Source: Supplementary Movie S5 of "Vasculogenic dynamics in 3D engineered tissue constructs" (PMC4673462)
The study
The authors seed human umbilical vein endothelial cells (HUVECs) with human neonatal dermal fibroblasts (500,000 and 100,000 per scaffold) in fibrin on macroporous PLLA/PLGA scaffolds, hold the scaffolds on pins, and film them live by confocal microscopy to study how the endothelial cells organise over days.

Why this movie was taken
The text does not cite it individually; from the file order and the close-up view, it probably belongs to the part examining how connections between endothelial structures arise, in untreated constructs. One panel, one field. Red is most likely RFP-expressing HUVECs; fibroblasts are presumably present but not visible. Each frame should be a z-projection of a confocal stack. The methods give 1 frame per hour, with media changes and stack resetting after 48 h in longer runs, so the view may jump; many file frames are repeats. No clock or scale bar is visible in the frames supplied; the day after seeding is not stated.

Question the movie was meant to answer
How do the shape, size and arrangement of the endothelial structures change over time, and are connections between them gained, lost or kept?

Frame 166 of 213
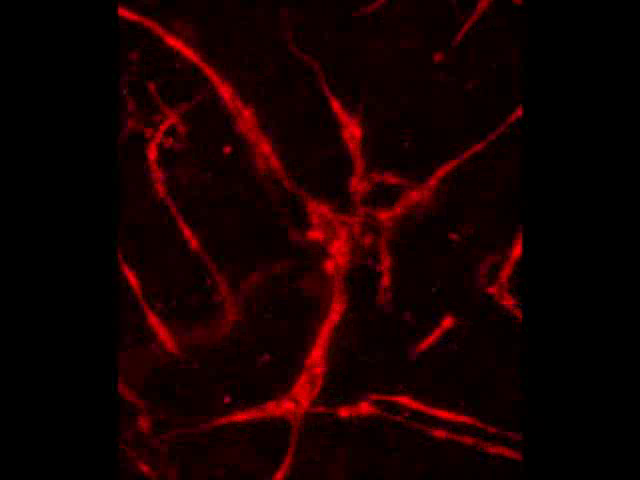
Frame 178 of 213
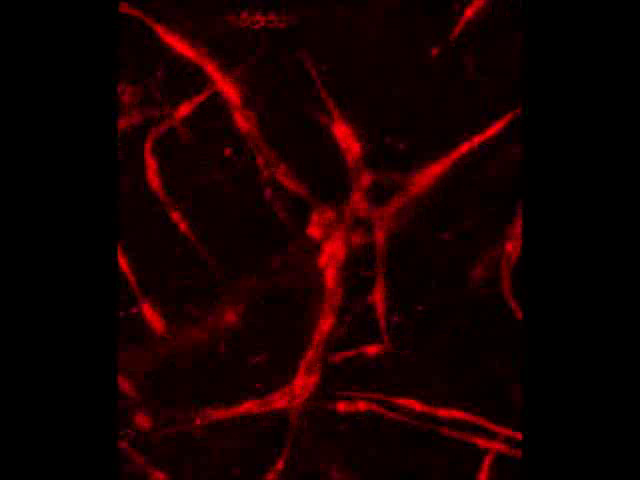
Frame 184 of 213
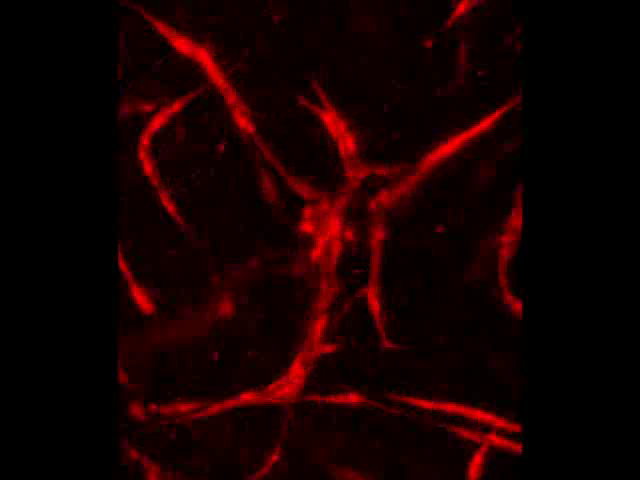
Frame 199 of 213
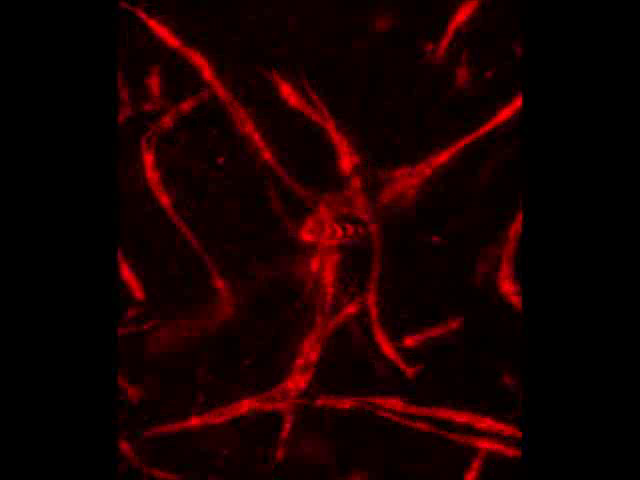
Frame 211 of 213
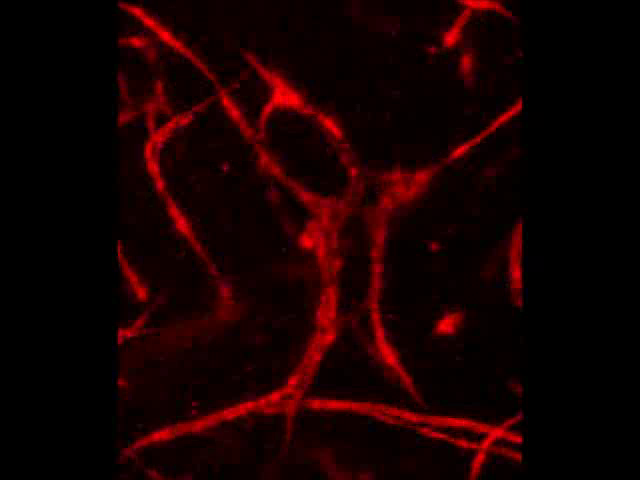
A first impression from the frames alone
A thread that overshoots the corner cord may have the upper sprout as its real partner. Seen: the long strand's upper process reaches the corner cord and a very faint line continues past it. Over the same period the upper sprout stops pointing outward and bends toward that side. By frame 211 the overshooting line and the outer tip of the upper sprout's arm end at nearly the same place, while the arm's side process curves to the corner cord. The notes treat the overshoot only as a crossing at another depth. Inference: the thread may pass over or under a nearer cord, touch or strain the fibrin near a farther partner, and so precede that partner's reorientation. Chance overlap in projection is the main alternative.

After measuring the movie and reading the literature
Thread and sprout approach, but guidance is unproven
In one place in one movie a thin endothelial process pokes past a neighbouring cord while a nearby sprout grows a new branch roughly towards it, but the branch may start first, stalls while the thread is gone and has not visibly met it by the end, so guidance by the thread is not shown.

What cannot be tested comes first: whether the thread causes the sprout's turn needs depth, fibrin, cutting and more events. This is one event in one projected movie.

Seen. A thin process from the left strand continues past a cord in 6 of 17 images (frames 175-187 and 211), with a marginal peak at 208; in the other ten it is within controls. It is therefore a probe that appears, disappears and returns, not a steady extension from 166. Its exact end is limited by block compression.

The upper sprout does not bend as a whole. It gains a second branch on its left side and loses its old outer process. A faint trace of the branch at 172 precedes the first overshoot above controls, at 175, by one image. That counts against guidance, but weakly.

Other measurements count for guidance. From 175 to 190 the branch tip approached the crossing from 165 to 77 um, heading within 13 degrees of the thread's far side in 5 of 5 steps. When the thread withdrew, the tip stalled at 88-70 um. Overshoot at the start of a step correlates with approach (0.76), but 8% of circular shifts do as well, the tips were read by hand, and there are 12 autocorrelated steps. When the thread returned at 208-211 the tip did not approach.

The end point is weaker than first described. At 211 the line's visible end and the arm tip are about 35 um apart with background between, and the arm's flank lies about 20 um beyond the line across a dark gap. The contact that does appear to form is the side process on the cord.

In S6, the one other movie examined closely, sprouts join strands and meet, but no thread crosses a nearer cord before a farther sprout turns: 0 of 1.

The paper prints this field as Fig 4B for cluster thinning and mentions neither event; Fig 2 shows forked tips and tip competition elsewhere. The nearest paper opened, PMC4763258, reports turning by retraction of one tip branch and persistence of another. Mutual extension through strained fibres is also known.

Commitment: fork switching plus separate probing about 65%; general attraction 18%; specific guidance 12%; image artefact 5%. Only the last idea but one would be new, and it is suggestive, not shown, for this single pair.

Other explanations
1. Non-specific mutual attraction of nearby endothelium (matrix strain or soluble cue), about 18%. For: side process meets the cord in 208-211; endothelial cells extend towards each other across strained fibres over 200 um pairs. Against: no force or fibre data here; the main advance runs largely along the cord.
2. The thread specifically guides the sprout, about 12%. For: heading 5 of 5 steps and the 0.76 correlation. Against: branch trace at 172 precedes the overshoot by one image, which meets the reader's own refutation weakly (faint trace, one image); no join by 211; no approach when the thread returns.
3. The line is a codec or ringing artefact, about 5%. Against: it peaks near the thread angle in several independent images. For: 16-px block edges truncate it.
Different depths cannot be tested without z-stacks and is compatible with the main explanation or rival 1.

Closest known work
Nearest: PMC4763258 (opened): sprout heading switches as one tip-cell branch retracts and another protrudes. Same: fork, retraction, turn. Differs: collagen, about 2 h, no neighbouring thread.
PMC10797481 (opened): endothelial cells extend towards each other through aligned, strained fibres before contact. Same: the proposed mechanism. Differs: cells on synthetic fibre matrices with measured displacement; no nearer cord crossed in the passages read.
PMC4133044 (opened): model, strain lines bridge gaps and cells follow. Differs: simulation.
PMC12702683 (only its opening in search): tip cells extend and retract protrusions before a directional phase. Differs: zebrafish, chemokine.
PMC4673462 (source, opened): anastomosis and cluster thinning.
Left as new: only the untested suggestion that a process passing a nearer cord steers a farther sprout.

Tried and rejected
My first report said the arm held its course while the overshoot was absent (190-205). The rerun shows the opposite: it stalled; that argument is withdrawn. Whole-field drift correction followed moving structures, so positions are relative to the crossing; the crossing itself shifts by several px, so small steps and later headings are unreliable. Automatic tip finding was fooled by debris and cord edges in several frames; tips were read by hand. Matching S5 to S2 failed. The circular-shift test has only 12 positions.

